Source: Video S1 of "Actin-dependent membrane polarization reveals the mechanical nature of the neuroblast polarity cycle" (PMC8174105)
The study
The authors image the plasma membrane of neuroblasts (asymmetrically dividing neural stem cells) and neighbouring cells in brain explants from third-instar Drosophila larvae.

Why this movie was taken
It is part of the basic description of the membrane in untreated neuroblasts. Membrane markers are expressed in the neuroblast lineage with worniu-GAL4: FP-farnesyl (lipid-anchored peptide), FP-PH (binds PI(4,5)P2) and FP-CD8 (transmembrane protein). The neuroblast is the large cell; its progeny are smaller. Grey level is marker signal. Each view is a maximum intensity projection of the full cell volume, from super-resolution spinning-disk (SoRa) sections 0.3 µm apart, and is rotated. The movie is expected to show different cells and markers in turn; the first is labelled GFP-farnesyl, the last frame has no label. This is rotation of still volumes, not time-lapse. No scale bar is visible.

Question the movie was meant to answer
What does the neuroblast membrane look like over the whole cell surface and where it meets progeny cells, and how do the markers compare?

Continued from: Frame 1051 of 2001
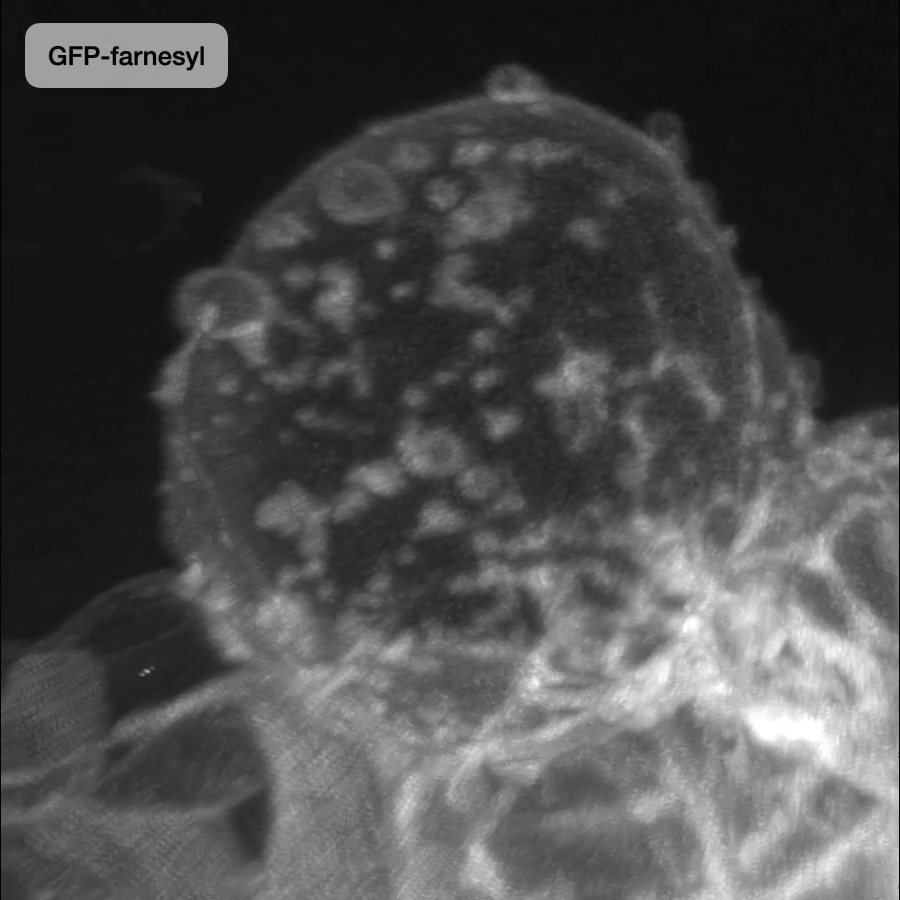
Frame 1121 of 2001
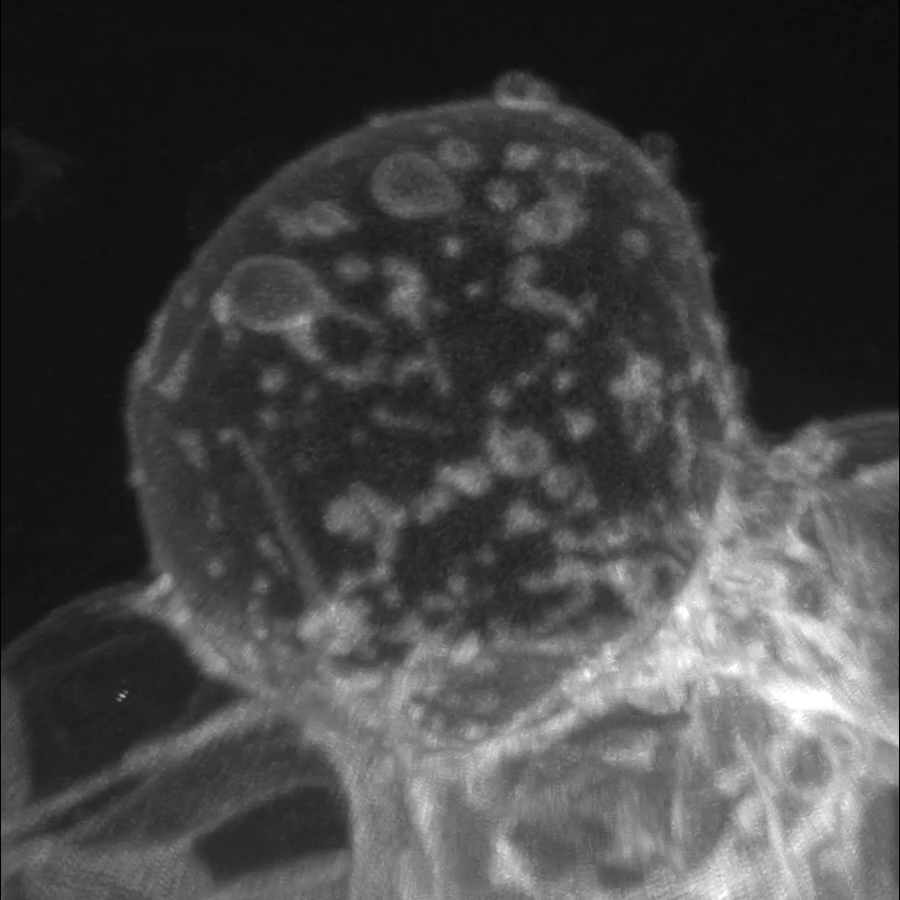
The third neuroblast did not change; its still volume turned a little further, paused, then turned back, and no cleavage furrow appears. The turn links two views of one structure: the dome that projected from the flank is again a smooth oval disc with a slightly brighter rim, as expected of a hollow pocket of thin membrane. The other large disc looks much the same, so it is probably a dome too, though it has not been seen in profile. Strands from the dome's base curve around a dim area, so patches, strands and pocket may form one connected patch of surplus membrane.

The contact itself is fairly smooth. As the progeny swung clear, its clean curved border emerged again from the tangle seen at the far end of the turn, so that tangle came from overlapping cells. Short ridges remain inside the border, so they probably lie on the neuroblast's face, though thin daughter extensions remain possible. The long straight ridge again reaches a patch near the contact.

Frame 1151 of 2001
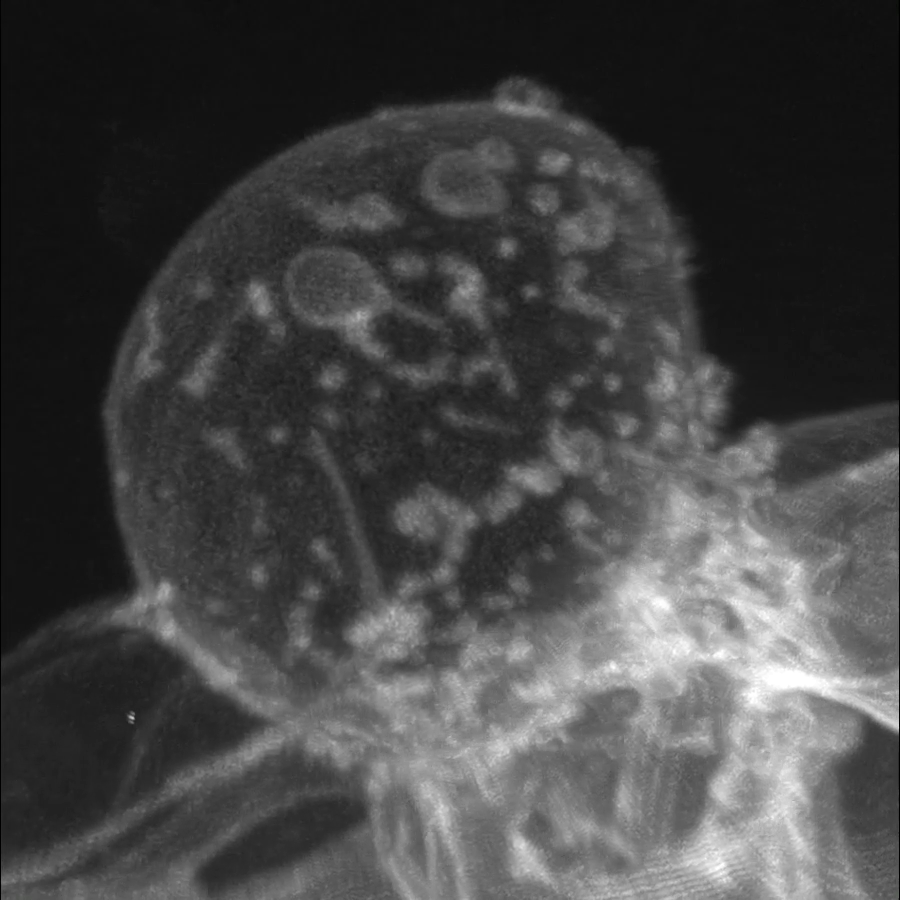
The third neuroblast did not change; the same still volume kept turning, back through its opening view and on toward the other side, and its outline still shows no cleavage furrow. The turn carried a group of patches and strands near the progeny to the flank, where they now stand out from the outline as a cluster of rounded bumps. At least some marker-rich patches on this cell are therefore raised membrane, probably crowded small protrusions or blebs, rather than GFP-farnesyl concentrated in a flat sheet.

Seen more face-on, the large dome separates from one bright body at its rim, so that body only appeared to sit at its base; the strands on the other side stay attached.

The short ridges near the contact moved with the dome and long ridge, which supports placing them on the same neuroblast face, then were lost against the bright progeny. The clean contact border blurred into a broad sheet as cells overlapped again, so its sharpness depends on viewing angle.

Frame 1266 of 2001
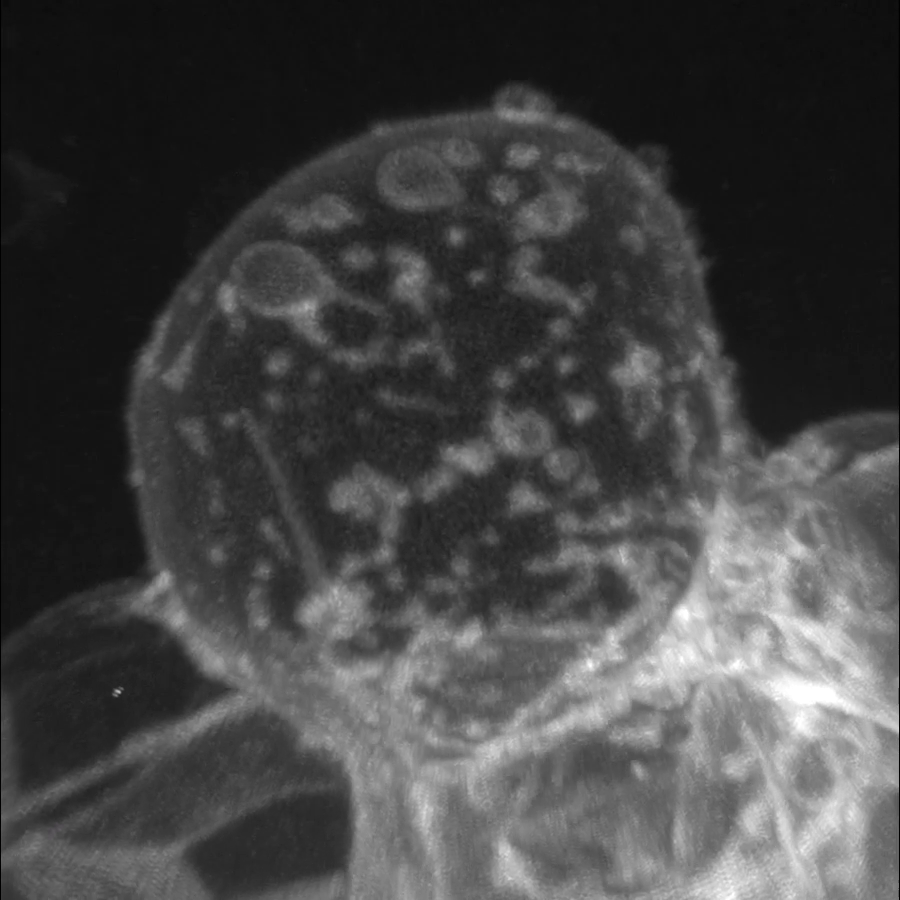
The third neuroblast did not change; its still volume turned considerably further, then swung back past its earlier angle, and no cleavage furrow appears. The swing separates neuroblast from progeny again: a smooth, curved border emerges from the bright tangle. Just inside it, several short, nearly parallel ridges run from the contact zone onto the free surface, some seeming to join the border. They resemble the finger-like ridges of the first cell, so ridges near the contact recur between neuroblasts, but with one shared marker they could still be neuroblast folds or thin daughter extensions.

The raised bumps on that flank turn inward and again look like irregular patches, supporting the idea that patches and protrusions are one structure seen from two angles. Two nearby patches now resolve as small rings with dim centres, like the cap at the free pole, which shows a rim around a dim interior. Some patches are therefore probably small hollow blebs, though attached vesicles would look similar, and no cortex marker distinguishes them.

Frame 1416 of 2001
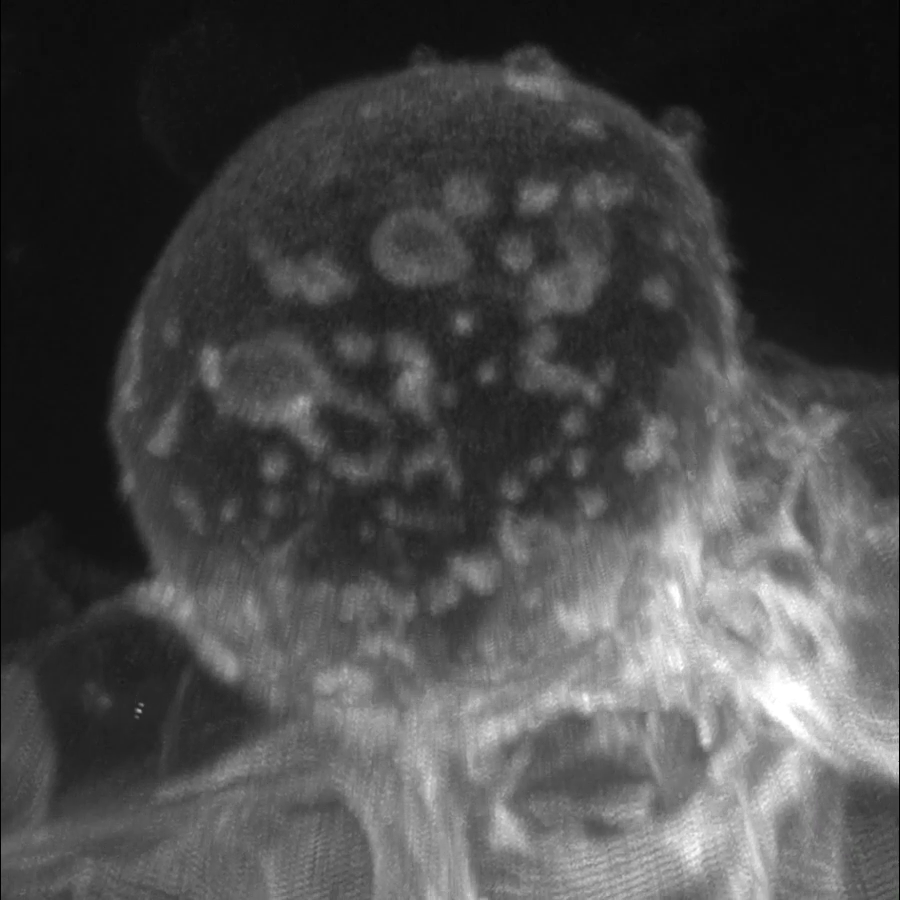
The third neuroblast did not change; its fixed volume tilted one way, swung back, then tilted further the other way, with no cleavage furrow at any angle. The first tilt resolves the second large disc: carried to the outline near the free pole, it projects as a rounded dome, so both large discs are outward pockets of membrane. Blebs remain the best candidate, with attached vesicles still possible.

The same tilt opened the contact. The smooth, curved border I described separated into diverging strands with dimmer areas between them, so it was partly several edges lined up. These strands probably mark where neighbouring daughters meet across the neuroblast's base.

On the return tilt, the contact became a broad veil that hid the short ridges and most of the long one. Surface newly turned into view beyond the domes looks smoother, so patches may be unevenly distributed, although poorer depth resolution could hide small ones. A small bump on the new outline suggests that pockets are not confined to one face.

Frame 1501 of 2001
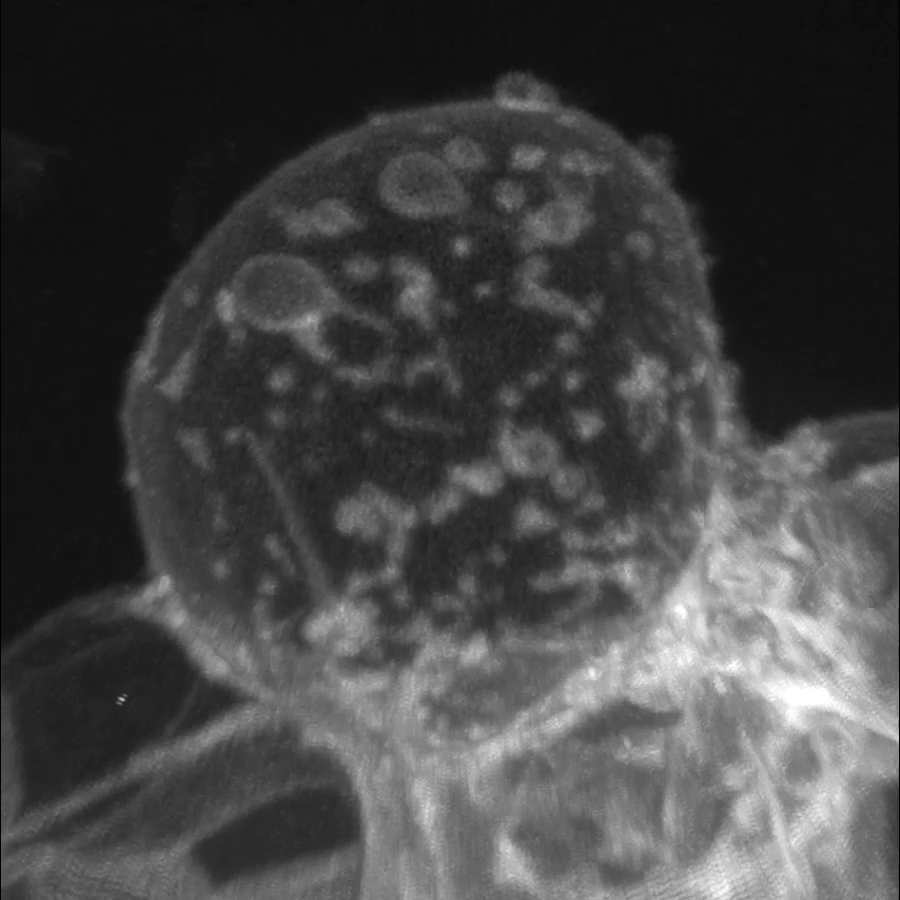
The third neuroblast did not change; its still volume tilted a little further, stopped briefly, then swung back, with no cleavage furrow. The swing shows what the veil was. As the patches and domes moved away from the progeny, the veil's edge moved the opposite way, toward them, as expected if the two lie on opposite faces of the cell. The veil is therefore probably contact or progeny membrane seen through the dim neuroblast in projection, not marker spread across the patch-bearing surface.

With it gone, a crowded zone of patches and short ridges reappears beside the contact. Several have dim membrane around them, and one patch is a ring with a dim centre, probably another small bleb. Surplus membrane on this face therefore need not be continuous with the contact. The long ridge still ends at a patch there, and some short ridges approach the border, so thin daughter extensions remain possible for those.

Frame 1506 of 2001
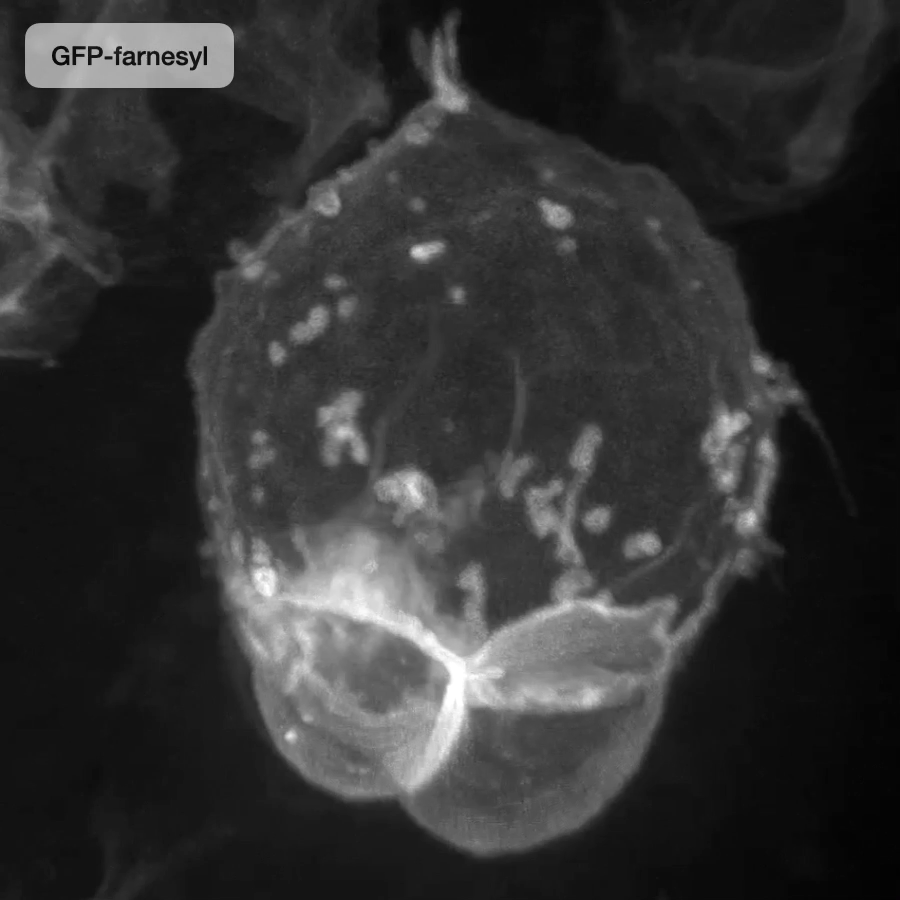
This is a fourth neuroblast, also labelled GFP-farnesyl, so the contrast again reflects variation between cells. Unlike the nearly round earlier cells, it tapers at its free pole to a point bearing a tuft of thin prongs. Mitotic neuroblasts usually round up, so this one is probably in interphase, although crowding by neighbours or attachment at the tip could also shape it. A fine filament extends from one flank into space with no labelled cell. It and the tuft are probably filopodium-like protrusions of the neuroblast, showing that its membrane can extend outward as well as lie along its surface.

Patches and rods are scattered over the free surface and denser toward the two daughters. The contact with one daughter is a smooth, moderately bright sheet with a scalloped rim, and a branched, knobbly strand rises from a point on that rim, as in the second cell. The wall between daughters is much brighter, probably because its doubled membrane is nearly edge-on.

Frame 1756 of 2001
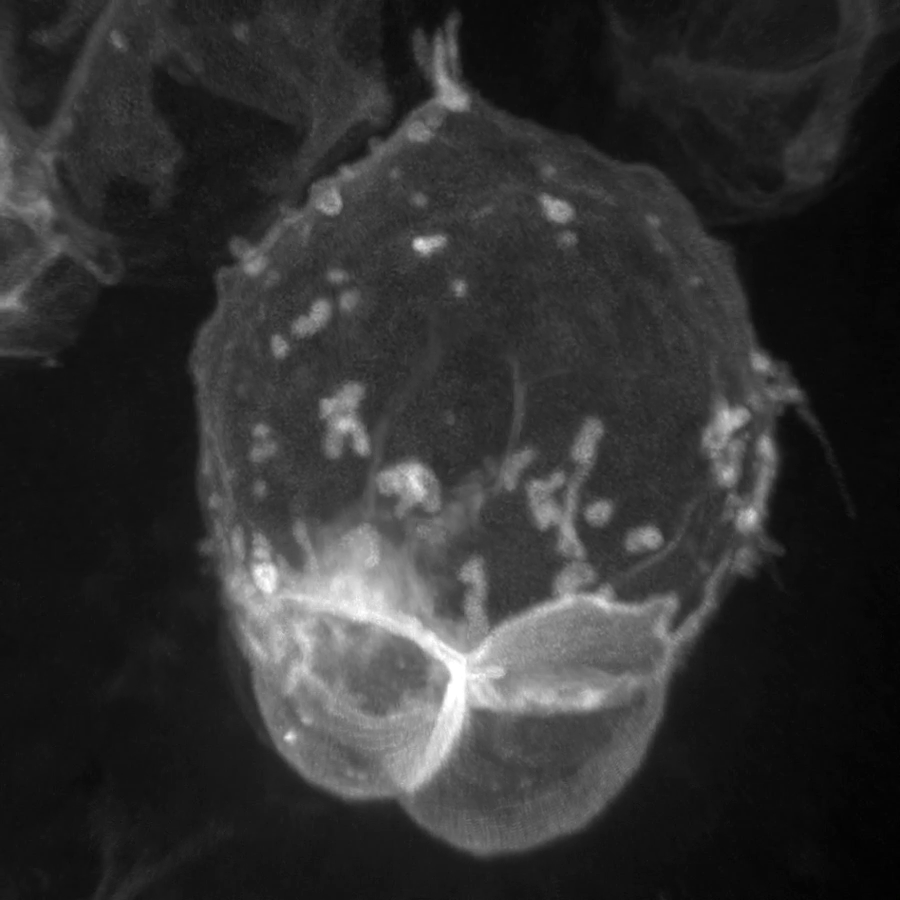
The fourth neuroblast did not change: its still volume swung one way, then the other, and returned, and no cleavage furrow appears. The tapered free pole and its prongs persist at each angle, so the point is real shape, and the interphase reading still fits.

The swing sorts membrane by cell face. The haze above the contact and two fine ridges move opposite to the bright patches, so they belong to the far side. The ridges run from that haze toward the free pole, much like ridges rising from a contact in the earlier cells. At one extreme, a further rounded cell appears behind a daughter; the haze is probably its contact, so I undercounted the progeny.

Leaving the haze, one near-face patch resolves as a ring with a dim centre, perhaps a small bleb. The knobbly strand moves with the near-face patches, and its rounded base stays on the contact rim at both extremes, which supports an origin there. On one flank, a bright ridge climbs from a corner of the same rim toward patches near the filament, lying inside the cell's outline and so along its surface. The wall between daughters opens into a broad, still-bright band, so edge-on viewing alone does not explain its brightness.

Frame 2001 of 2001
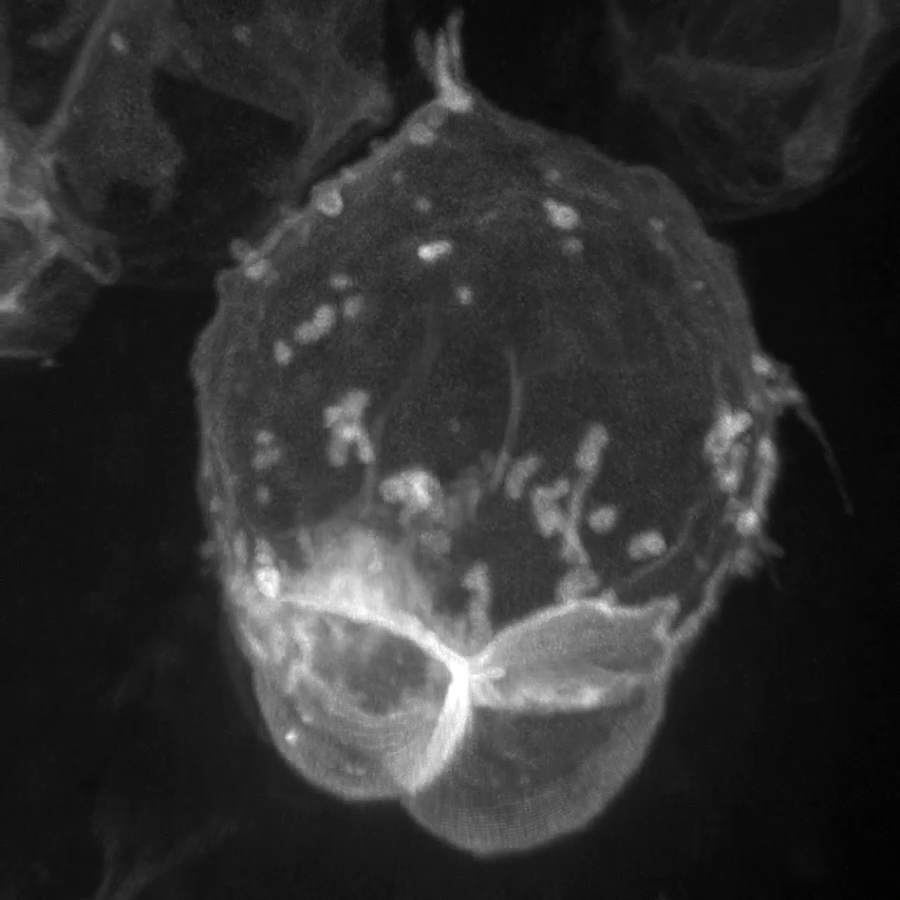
The fourth neuroblast did not change: the same still volume nodded both ways and returned almost to its earlier view, with no cleavage furrow.

When the progeny contacts turn face-on, the haze disappears from above them and one daughter's contact opens into a broad, even sheet. Tilted the other way, the near part of that sheet narrows nearly to a line while its far part shows as a dim wedge above it, as expected of smooth, apposed membranes forming a cup without large folds. The far-side haze then spreads upward and frays into strands toward the free pole, strengthening the view that ridges connect with a contact.

The knobbly strand foreshortens, but its base stays beside the rim in the views that separate them. A shorter strand rises near where two contacts meet. Either could be a neuroblast fold or a daughter extension.

This is still the neuroblast introduced as GFP-farnesyl, so the interval offers no comparison with another marker. Across the four cells, ridges, patches or protrusions recur, but their arrangement varies.

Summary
The neuroblast is a neural stem cell that divides asymmetrically, leaving small daughters attached to its basal side. GFP-farnesyl, anchored by lipid to the inner leaflet, reports where plasma membrane lies. The movie rotates four still volumes, so its differences are between cells and record no growth or remodelling.

- Frames 1–501: a nearly round neuroblast has a mostly dim free surface crossed by a long, branched ridge joined to the daughter contact.
- Frames 506–1001: a second carries dense patches, stubby protrusions and ridges rising from a scalloped contact.
- Frames 1006–1501: a third carries patches, ridges and hollow domes.
- Frames 1506–2001: a fourth tapers to a pronged tip and bears scattered patches, strands and a flank filament.

These structures probably hold surplus membrane, but the movie does not test whether division uses it. In other live imaging, apical protrusions of mitotic neuroblasts disappear as the apical cortex expands in anaphase, yet blocking their formation did not stop division (PMC10331462). No cell shows a clear cleavage furrow, so the cell-cycle stages here remain unknown, and stage could explain much of the variation.

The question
The movie answers this partly. It clearly shows that neuroblast membrane is uneven over the whole surface, with ridges (frame 1), patches and domes (1051, 1317), and prongs and strands (2001). Daughter contacts are marker-rich sheets, in places smooth and narrow when edge-on (909), so two apposed membranes explain much of their brightness. With both cells labelled, ridges near contacts could belong to either.

The markers cannot be compared here. All four cells were labelled GFP-farnesyl when first shown, and the label fades early in each segment. The comparison is in another movie of the same paper, which shows one neuroblast each with GFP-farnesyl, GFP-PH and GFP-CD8. All three bear patches or ridges, so unevenness is not peculiar to the lipid anchor, but one cell per marker cannot separate marker from cell differences. This movie is therefore probably not Video S1, and no label here states treatment or stage.

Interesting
1. Hollow domes bulge from the third neuroblast; two discs became domes in profile (1051, 1317). They could be blebs, where membrane leaves the actin cortex, or attached vesicles. I am confident they project outward, but less sure what they are. Live imaging with an actin or myosin marker would show whether they inflate, refill with cortex and retract.

2. Ridges rise from daughter contacts in several cells, often at points on a scalloped rim (506, 2001), and on both faces of the second (941). Contacts may anchor neuroblast folds, or daughters may send thin extensions over their mother. The association is fairly secure, the ownership unknown. Labelling single cells in different colours, or electron microscopy, would settle it.

3. The fourth neuroblast has a pointed, pronged free pole and a thin filament on its flank (1506–2001). These may be filopodium-like processes that anchor the cell or contact glia, though damage during explant preparation could also leave such threads. My confidence is low. Glial co-labelling in intact brains, with live imaging through division, would test both ideas.

